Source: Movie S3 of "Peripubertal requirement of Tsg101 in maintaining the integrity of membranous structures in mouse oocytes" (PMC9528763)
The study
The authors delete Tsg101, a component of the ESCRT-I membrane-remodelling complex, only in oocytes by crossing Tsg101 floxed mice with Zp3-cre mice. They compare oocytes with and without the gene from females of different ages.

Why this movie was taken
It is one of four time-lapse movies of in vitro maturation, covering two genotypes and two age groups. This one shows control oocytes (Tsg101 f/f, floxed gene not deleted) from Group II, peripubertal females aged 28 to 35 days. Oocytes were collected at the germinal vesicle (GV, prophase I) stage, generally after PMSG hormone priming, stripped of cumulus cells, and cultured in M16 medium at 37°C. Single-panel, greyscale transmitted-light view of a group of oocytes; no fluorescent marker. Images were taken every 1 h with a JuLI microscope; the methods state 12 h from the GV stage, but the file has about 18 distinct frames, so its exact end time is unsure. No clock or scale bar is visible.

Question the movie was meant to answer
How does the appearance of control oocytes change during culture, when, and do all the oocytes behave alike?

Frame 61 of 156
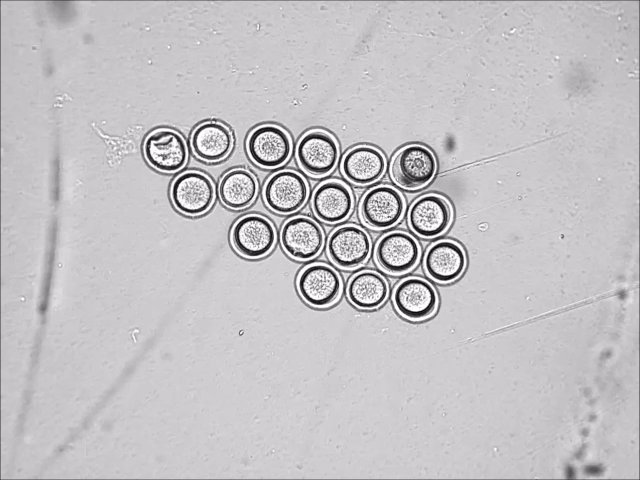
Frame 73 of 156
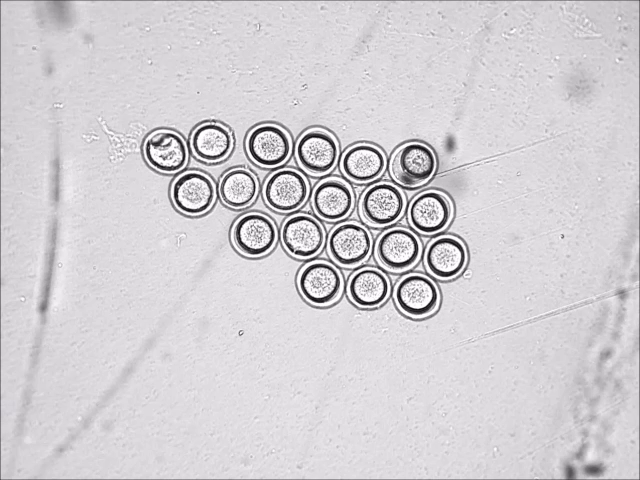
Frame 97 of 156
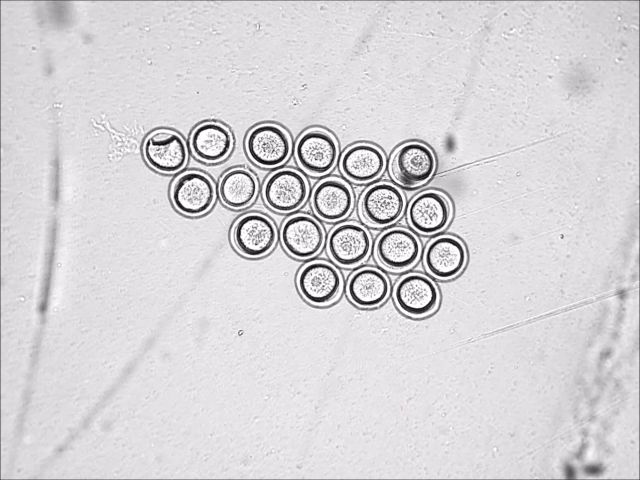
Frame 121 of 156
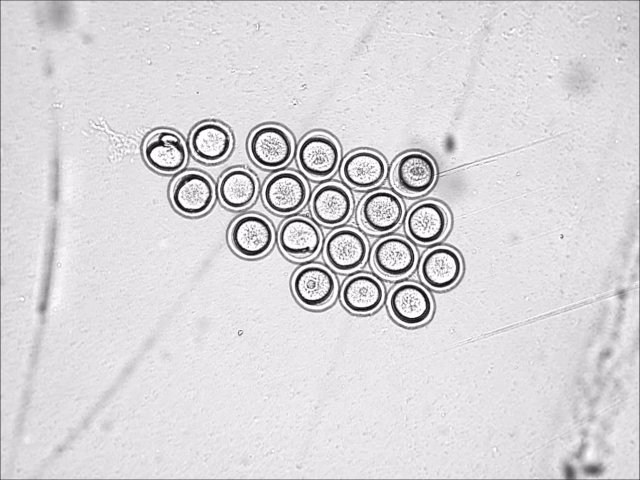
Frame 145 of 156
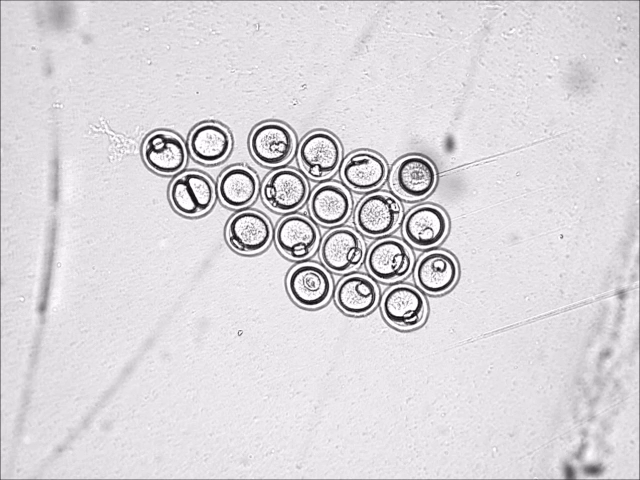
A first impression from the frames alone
One control oocyte divides into near-equal halves by a one-sided furrow, hours after its cortex became irregular. Seen: the margin is irregular from about frame 73 and flattened by frame 97. A cleft reaches the cell centre from one side at frame 136, and a straight boundary divides two similar halves at frame 145. The split falls in the same interval as the group's burst of polar bodies, which fits a meiotic anaphase trigger better than random fragmentation. Known: anaphase with a central, unmigrated spindle can give near-symmetric cleavage. Inference: a local cortical actomyosin defect may have blocked spindle migration and then biased where the furrow began. The cell is a control, so such events belong to the baseline for the Tsg101 comparison.

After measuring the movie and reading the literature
A mouse egg splits evenly, as already scored
One of 20 normal-genotype mouse eggs in this movie split into two equal halves instead of budding off a tiny polar body; the paper already shows and counts such eggs, and whether the earlier dent in its edge or the position of its spindle caused the split was not tested.

No cause could be tested: DNA, spindle and actin were not imaged, and stills are hourly. A maturing mouse egg normally divides very unevenly, discarding a small polar body. Here 1 of 20 control oocytes, the first of the second row, cut itself in half. The event is real. The movie holds only 11 distinct stills, and two show it: a cleft from below reaching the centre, then a straight boundary between halves of 578 and 613 square pixels. The later Fig. 1B 12 h still shows it still halved. The cleft appears as neighbours with polar bodies rise from about 2 to 9, so meiotic cytokinesis is likelier than fragmentation.

The proposed dent cause is weak. A dent did grow at upper left (210-220 degrees) from frame 78 to 126. But it had rounded out by the cleft still, and the cleft opened at 70 degrees, some 145 degrees away. Six of the 19 other oocytes scored higher on a rough dent measure, and five of those made ordinary polar bodies. In the younger control movie over twenty oocytes, by eye, are dented mid-culture, and none ends two-cell-like. On the other side, the far end of the split (244 degrees) lies near the dent; the dish's second two-cell-like oocyte also ranks among the seven highest scores of 20, which chance gives about one time in nine; and the cell may have rotated inside its shell.

The spindle position is open. In untreated oocytes, PMC6168559 found that central spindles furrow from two sides almost together (n=6), whereas off-centre spindles lying non-perpendicular to the cortex furrow only the near side (n=11), and can then give near-equal halves. The cleft here is one-sided. I favour an off-centre, sideways spindle at about 50%, a central one at about 35%, from one still of one cell. The second two-cell-like oocyte, with a central elongated zone, points the other way for that cell. Similar oocytes follow raised cAMP or DMSO.

The source paper already has the event. Table 1 and Fig. 1D score 'abnormal 2-cell-like morphology' in 2 of 132 Group II control oocytes. Fig. 1B displays this oocyte and a second, the last of the first row, which split after the movie ended; that these are the two counted is inference. The other three movies show none. So the reader is right that such events belong to the control baseline, and it is already tabulated. The passages read give no furrow dynamics or cause, but the one-sided furrow has a direct precedent. Interest is low.

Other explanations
1. Central unmigrated spindle (reader's version), about 35%. For: gives equal halves; the dish's second two-cell-like oocyte shows a central granular elongated zone before splitting. Against: the cleft is one-sided, unlike the two-sided furrows of untreated central spindles. A lagging or out-of-focus second furrow could mimic this.
2. Early dent blocks migration and sets the furrow site, about 10%. For: it precedes the split; the second end of the plane (244 deg) lies near the dent (200-230 deg); in the rough dent score both oocytes that end two-cell-like are among the 7 highest of 20 (2.8 and 4.0; chance of this about 0.11 by simple combination, score inflated by centring errors and by debris at the second oocyte). Against: the cleft starts about 145 deg from the dent, after it rounded out; 6 of the 19 other oocytes score higher than this one and 5 of those 6 made ordinary polar bodies by 12 h, including the most dented (9.4); in S1 over 20 controls are dented by eye at frame 78 and none is two-cell-like at 190. The oocyte could have rotated inside its zona between stills.
3. Fragmentation, degeneration or a fold, about 5%. For: an S1 oocyte has a straight dark edge. Against: that one has material on one side only and rounds up; this one has two filled halves of equal area lasting to 12 h.
4. Artefact of frames, focus or splicing, under 2%: seen in three stills.

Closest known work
PMC9528763 (source, read in part): same oocyte shown and class counted; no dynamics or mechanism.
PMC6168559 (opened), nearest for the furrow: in untreated mouse oocytes, off-centre non-perpendicular spindles furrow one side (n=11) and can cleave near-symmetrically without protrusion; central spindles furrow two sides (n=6). Same one-sided, through-centre furrow; differs in imaging spindles. What is left as new here is only one more unlabelled example preceded by a dent.
PMC3256179 (opened): raised cAMP gives 2-cell-type division from central chromosomes; no controls were 2-cell type. Same outcome, drug-induced.
PMC4074394 (opened): DMSO causes 2-cell-like MII oocytes without spindle migration or actin cap. Same morphology, chemical cause.
PMC7125192 (abstract only): low cortical tension causes aneuploidy despite normal spindle morphogenesis; no link in the abstract between a local dent and even division.

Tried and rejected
Automatic dent metric on the main movie and S1: in the main movie its circles fall on the 20 oocytes, but off-centre fits inflate scores; in S1 some circles fell between cells, so S1 scores are unused and the S1 dent count is by eye. Zona fitting by Hough jumped between zona edges, so fixed centres were used in a check. The S1 straight-edged oocyte was checked as a lookalike and rejected. Oocyte rotation inside the zona was not measured. Searches for a spontaneous baseline rate in controls found no better count than the source table.

